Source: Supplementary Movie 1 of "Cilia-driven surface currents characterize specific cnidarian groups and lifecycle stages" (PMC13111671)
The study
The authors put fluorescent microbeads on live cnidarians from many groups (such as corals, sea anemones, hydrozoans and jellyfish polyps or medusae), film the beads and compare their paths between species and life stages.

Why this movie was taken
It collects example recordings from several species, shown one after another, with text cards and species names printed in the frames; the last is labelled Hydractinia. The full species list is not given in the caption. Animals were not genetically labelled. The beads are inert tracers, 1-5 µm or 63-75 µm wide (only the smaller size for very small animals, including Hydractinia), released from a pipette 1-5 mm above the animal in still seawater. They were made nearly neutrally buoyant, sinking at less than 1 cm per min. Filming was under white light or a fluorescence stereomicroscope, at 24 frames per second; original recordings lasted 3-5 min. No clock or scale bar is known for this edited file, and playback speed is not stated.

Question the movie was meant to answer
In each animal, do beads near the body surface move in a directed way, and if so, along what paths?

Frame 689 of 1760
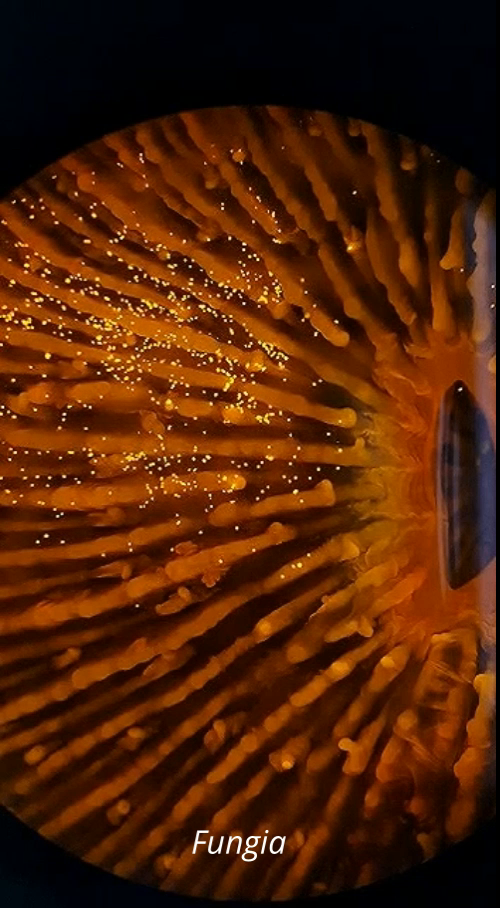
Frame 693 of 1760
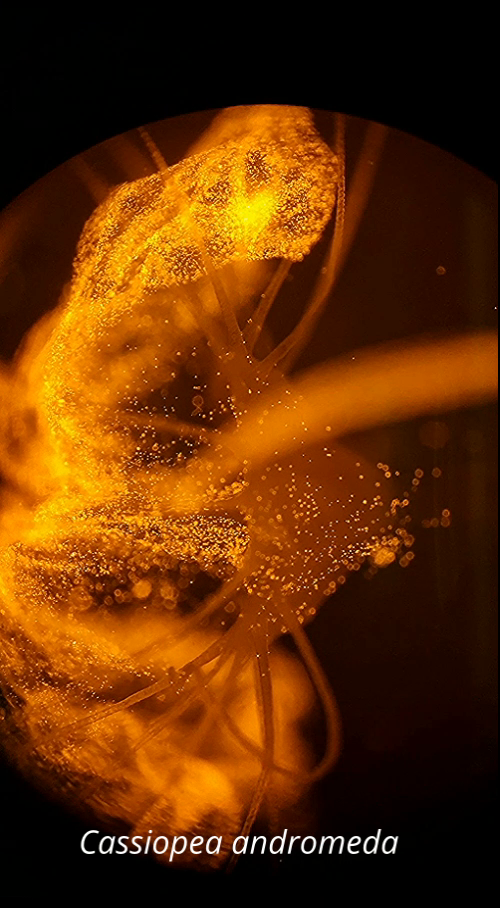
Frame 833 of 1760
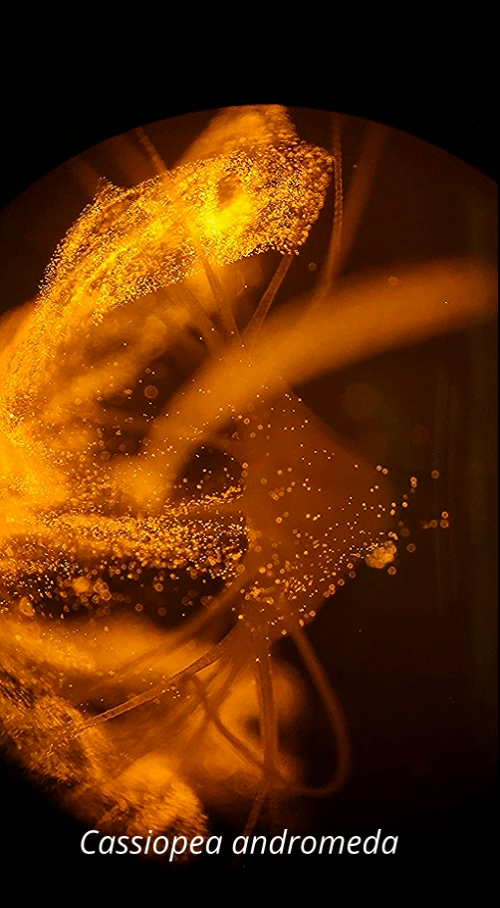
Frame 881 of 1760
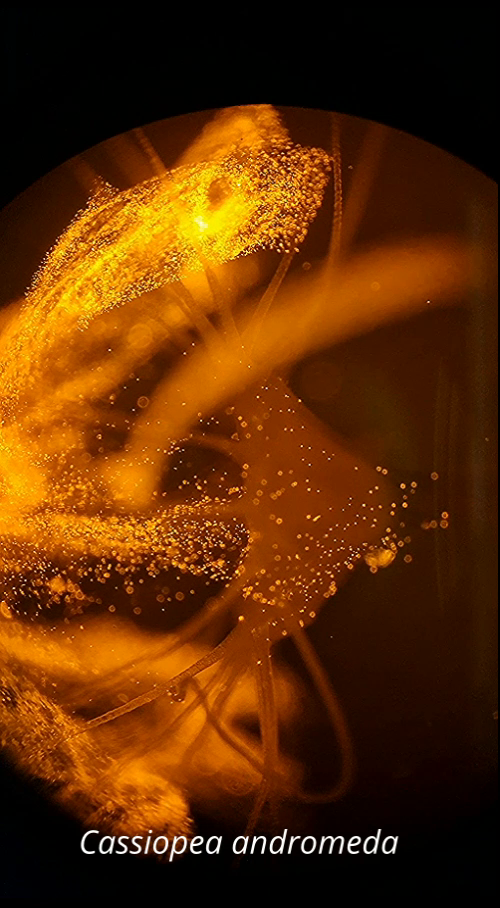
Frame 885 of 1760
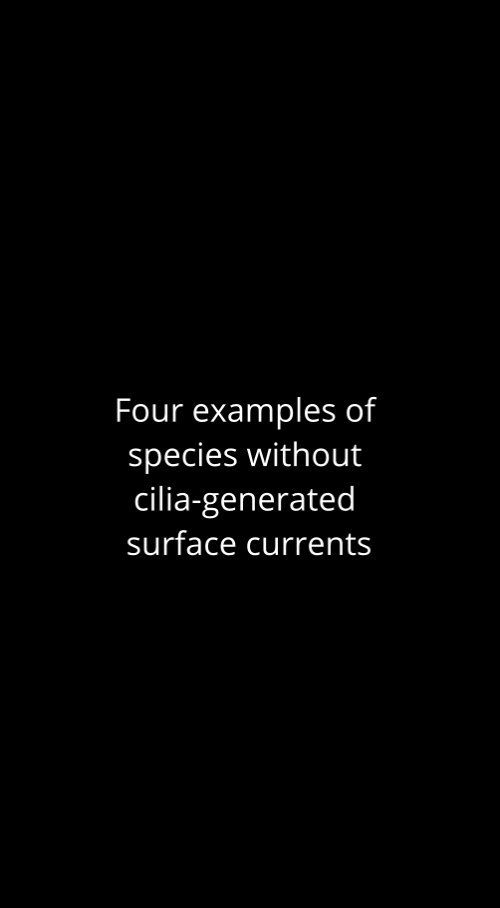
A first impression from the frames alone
The sheet opens a hole, grows a peak and becomes streaked, as a cohesive mucus veil under tension would. Seen: at first the sheet has a patchy, almost cellular texture. Later its beads form longer, more aligned streaks, a dark hole appears and enlarges beside the brightest patch, and a small pointed peak forms on the outer edge near a blurred tentacle. The border nearest the body stays sharp. Established: suspended dye or beads are also stretched into streaks by shear, but cnidarian mucus is viscoelastic and can tear or snag. Inference: the polyp's stream may be pulling a cohesive bead-mucus veil off or past the tentacles, so cilia would move a material sheet as well as water. The notes mention stretching but not the hole, the peak or the change in texture.

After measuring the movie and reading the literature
Bead cloud stretches; its hole barely grows
In one recording of one Cassiopea polyp, a dense cloud of tracer beads is drawn out smoothly in the animal's water current and grows a small peak, while its dark hole barely changes in area; no test done here shows a sheet of mucus.

The tests that would decide this could not be run: there is no mucus stain, mucus-removal control, depth stack or second Cassiopea polyp. Everything below is one clip of one animal.

The question is whether the bright sheet above a Cassiopea polyp is a mucus veil that tears and snags, or a bead cloud carried by water. The sheet is real and drifts left and down. Of three claimed changes, one is confirmed.

The hole does not open much. Relative to its own rim it covers 387 px in frame 694 and 438 px in 874, with a maximum of 462 at 778, and it becomes narrower and taller. Its beads do disappear from view, mostly between frames 754 and 769. A sharpness change then affects 2 of 6 regions, with a brief image shift at the distant body edge and lower tentacles; 4 of 6 regions keep their sharpness. Refocusing is my inference, not a proof. The hole's change of shape is also not what the surrounding stretch predicts, so its origin is unsettled.

The peak is real and starts before that change. It grows from 12 to 24 px. Its tip moves left about 21 px, against 24-39 px for three neighbouring points, so it lags but is not pinned. The nearby tentacle is blurred where tip beads are sharp. Slow water near a tentacle is a possible, untested cause.

Alignment does not increase in 3 of 3 regions, though the left texture rotates by 18 degrees and its edge comes into focus.

To frame 754 both sheet regions stretch while keeping area (1.09 by 0.92; 1.06 by 0.91). The jet stretches more, but the upper stream and lower cloud stretch less. Neighbour patterns persist at 0.68 in both sheet regions, against 0.61 and 0.57 in those two: slightly in the veil's favour, and too small a gap to show cohesion. Fine and coarse textures near the hole move together, so layers were not shown. Slow viscous flow keeps neighbours together too (established).

The paper reports the polyp current; a supplementary panel shows a similar view with tracks on the body and stream only. I found no mention of hole or peak; Figs 1 and 3 were not opened. The nearest opened paper on mechanism shows particle-laden mucus moved by cilia in a coral. What remains is a cusp and a stretch at one polyp.

Passive flow as the main cause: about 70%. The veil is not excluded.

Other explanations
1. Cohesive bead-mucus veil under tension, tearing and snagging, about 12%. For: real peak; slightly higher persistence in the sheet; textures near the hole move together; authors put beads into the surface water or mucus layer and say beads adhered to the surface. Against: hole area +13% with no opening along the stretch; tip moves about 21 px, so it is not pinned; the adjacent tentacle is blurred where tip beads are sharp. Coherence alone cannot decide, since slow viscous flow also keeps neighbours together (established).
2. Weak gel or mucus-thickened suspension that flows like a liquid, about 15%. Nothing excludes it and nothing requires it.
3. Display or focus artefact without real deformation, under 3%. Against: tracked stretching and a peak that starts before the sharpness change.

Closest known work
Nearest opened paper for the mechanism: PMC4740404 (opened, passages). In the coral Lophelia, particle-laden mucus strings and sheaths are moved by water turbulence and cilia, compacted and detached. Same: particles carried as a possible mucus-bound mass. Differs: coral, stress-induced mucus, evidence for mucus. What is left as new: only an edge cusp and stretching in a bead cloud at one Cassiopea polyp, with no mucus shown.
PMC13111671 (source, opened): same ciliary stream and bead tracers; no account of the sheet found.
PMC7018847 (opened, passages): mucus with cassiosomes from Cassiopea medusae; no polyp veil in the passages read.
PMC7200650 and PMC9473484 (search results only): coral ciliary vortices with particle velocimetry; sponge mucus transport.
Searches cover titles and abstracts only.

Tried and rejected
Whole-pixel PIV was too coarse for the slow sheet. A fixed-threshold smooth-hole detector found no hole before 766 and gave 86-200 px afterwards, without a steady trend after 790; it misses the hole while beads or blur cover it, so a rim-relative threshold was used instead, which hides that loss of beads. Early peak prominences of about 384 px were mask failures. Late-clip strain is weak because texture correlation is low. A whole-frame flow run returned no output and was redone by region. The body-bead region had 9 px residuals and is not a control. Registration of the upper tentacles drifted to -29 px and was not used. The fine-versus-coarse test did not separate layers.

